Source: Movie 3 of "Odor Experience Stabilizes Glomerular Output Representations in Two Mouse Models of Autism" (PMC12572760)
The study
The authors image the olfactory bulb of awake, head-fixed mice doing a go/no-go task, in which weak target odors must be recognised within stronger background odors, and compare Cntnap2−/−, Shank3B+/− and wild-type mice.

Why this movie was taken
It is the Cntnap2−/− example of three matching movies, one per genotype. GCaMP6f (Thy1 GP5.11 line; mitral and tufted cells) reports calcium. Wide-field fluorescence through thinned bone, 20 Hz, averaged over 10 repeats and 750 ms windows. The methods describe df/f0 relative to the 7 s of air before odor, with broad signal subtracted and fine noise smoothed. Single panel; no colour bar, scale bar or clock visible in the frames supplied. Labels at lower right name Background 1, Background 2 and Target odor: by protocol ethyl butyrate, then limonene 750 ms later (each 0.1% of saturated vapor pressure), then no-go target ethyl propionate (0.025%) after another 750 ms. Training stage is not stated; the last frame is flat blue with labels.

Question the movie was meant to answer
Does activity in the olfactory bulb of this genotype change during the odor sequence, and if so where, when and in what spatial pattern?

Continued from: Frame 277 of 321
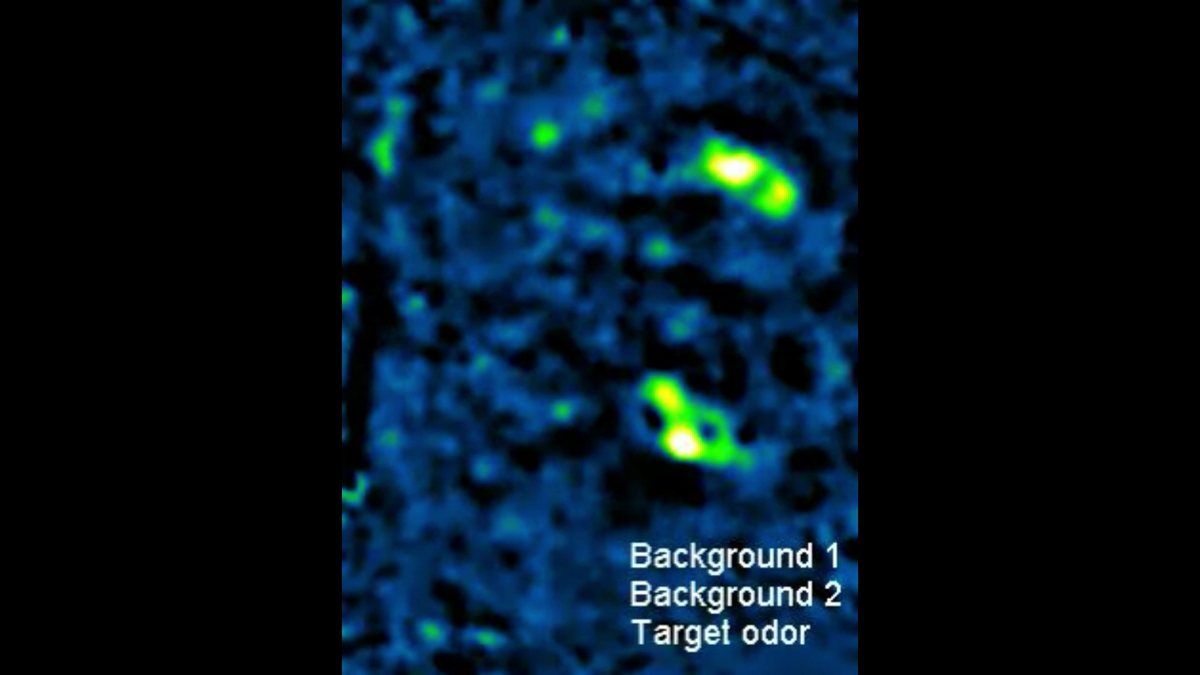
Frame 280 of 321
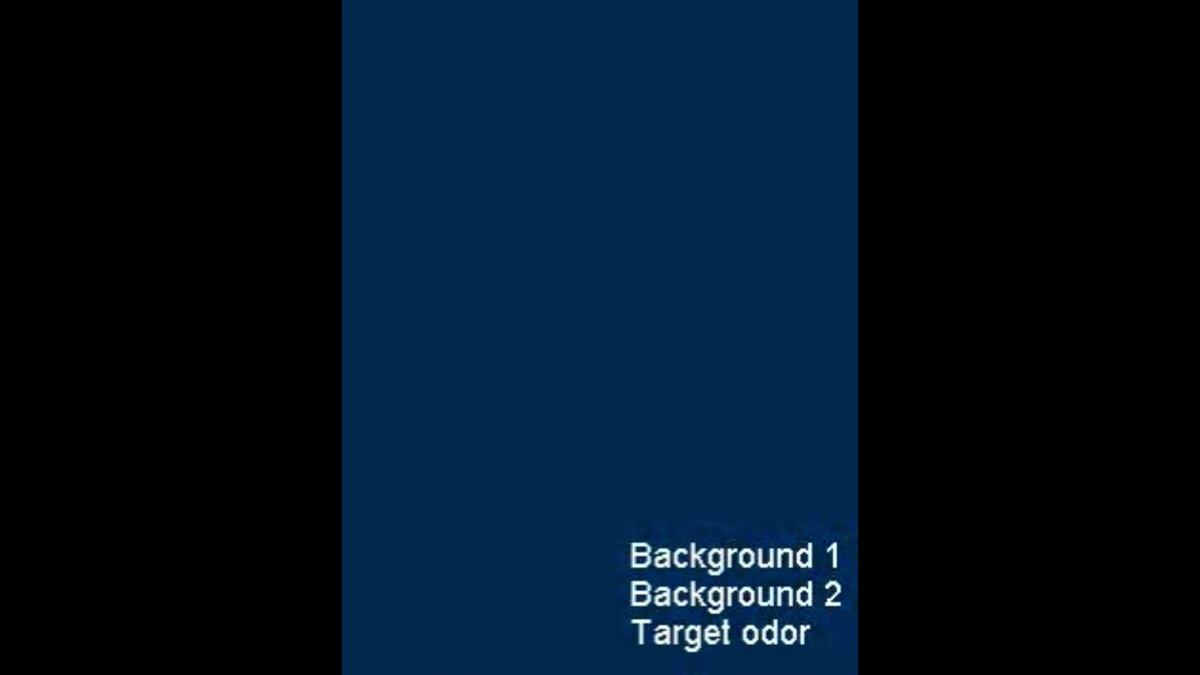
Mitral and tufted cells in the two core glomerular groups are still strongly active when usable data end, so the movie never shows their response decaying. The map is identical from 277 to 279 only because one image is held over those frames, as images are held for two or three frames throughout this movie; it does not mean that the tissue stopped fluctuating. At 280 the whole field becomes uniform at once. GCaMP6f unbinds calcium over many tens of milliseconds or longer, and inhibition would not erase vessels, margins and noise together, so this is missing or blank data, not silencing of the bulb.

The last usable map thus shows paired, persistent odor drive, probably through glomeruli shared by the odors, with weaker members waxing and waning. It shows no clear target-specific group, and neither recovery after odor nor a genotype effect can be judged here.

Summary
Odor receptor input excites mitral and tufted dendrites glomerulus by glomerulus, while local interneurons probably limit weaker ones. Before odor, calcium rose in bursts near frames 7-12, 42-46 and 74-79, mostly on one side of the presumed midline, with two dips between. Background 1 is labelled at 85. First foci appear by 104, and by 108 a strong map stands in both halves; it narrows to two core groups by 127. Background 2 is labelled at 117 and the target at 149. Activity is lowest near 136-138, and the map rebuilds mostly before the target label. Afterwards it waxes and wanes, with strong phases at 196-202, 228-242 and 269-274. Weaker glomeruli usually drop out first, and both cores stay active to the last usable image (277-279). Frames 280-321 are blank, not silence. Each image is held for two or three frames, and labels are exactly 15 images apart, so at 20 Hz their spacing is 750 ms and the first response lags its label by about 0.4 s. Successive images are too independent to be 750 ms running averages.

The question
Partly. Activity does change: paired glomerular groups become strong by 108 and persist through 277, more bilaterally than the pre-odor bursts (compare 74 with 142 and 222). The lower chain's core is the best odor-linked evidence, because it is near baseline before odor. Specific effects of limonene and ethyl propionate are not resolved: mostly the same glomeruli recur, the rebound after limonene falls where the pre-odor rhythm alone would place it, and small spots lit around 160-185 also occurred before odor. Vessel- or movement-like streaks and broad-signal subtraction limit suppression claims. In the matching examples, the wild-type bulb is much steadier before and during odor and responds at a similar delay, while the Shank3B+/− bulb responds later and also fluctuates strongly. One mouse each, on its own display scale, cannot show a genotype effect, and the blank ending hides recovery.

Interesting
1. Slow rhythm. Pre-odor bursts recur about every 0.8 s, and odor maps fluctuate on similar or longer intervals. Wild-type mice in a related task sniffed about 2.2 times per second before odor and 3-4 times during it [PMC9925783], so one burst per sniff is unlikely at those rates; slow sniff-depth, arousal or blood-flow changes are candidates. Confidence is moderate for the rhythm, low for the cause. Record respiration and pupil, and analyse single trials.

2. Reused territory. The upper broad patch during odor overlaps the large pre-odor focus at 74, and it comes and goes while the cores persist, with a mirrored lower partner during odor. Narrow, vessel-like streaks tend to vary in opposition to it. Its glomeruli may respond to airflow or internal state as well as odor, or blood flow may contribute. Confidence is moderate for the overlap, low for the cause. Compare clean-air flow with each odor alone, block one nostril, and add a calcium-independent channel.

3. Ordered recruitment. The compact upper spot often outlasts the broad patch, and at 263-269 it returns first, suggesting different effective thresholds. The outer focus of the upper pair follows the lower chain more closely than its own core, so differences are set glomerulus by glomerulus and not simply by side. Confidence is moderate for the order, low for the mechanism. Use concentration series with imaging of receptor axons and output cells, then block local GABA receptors.

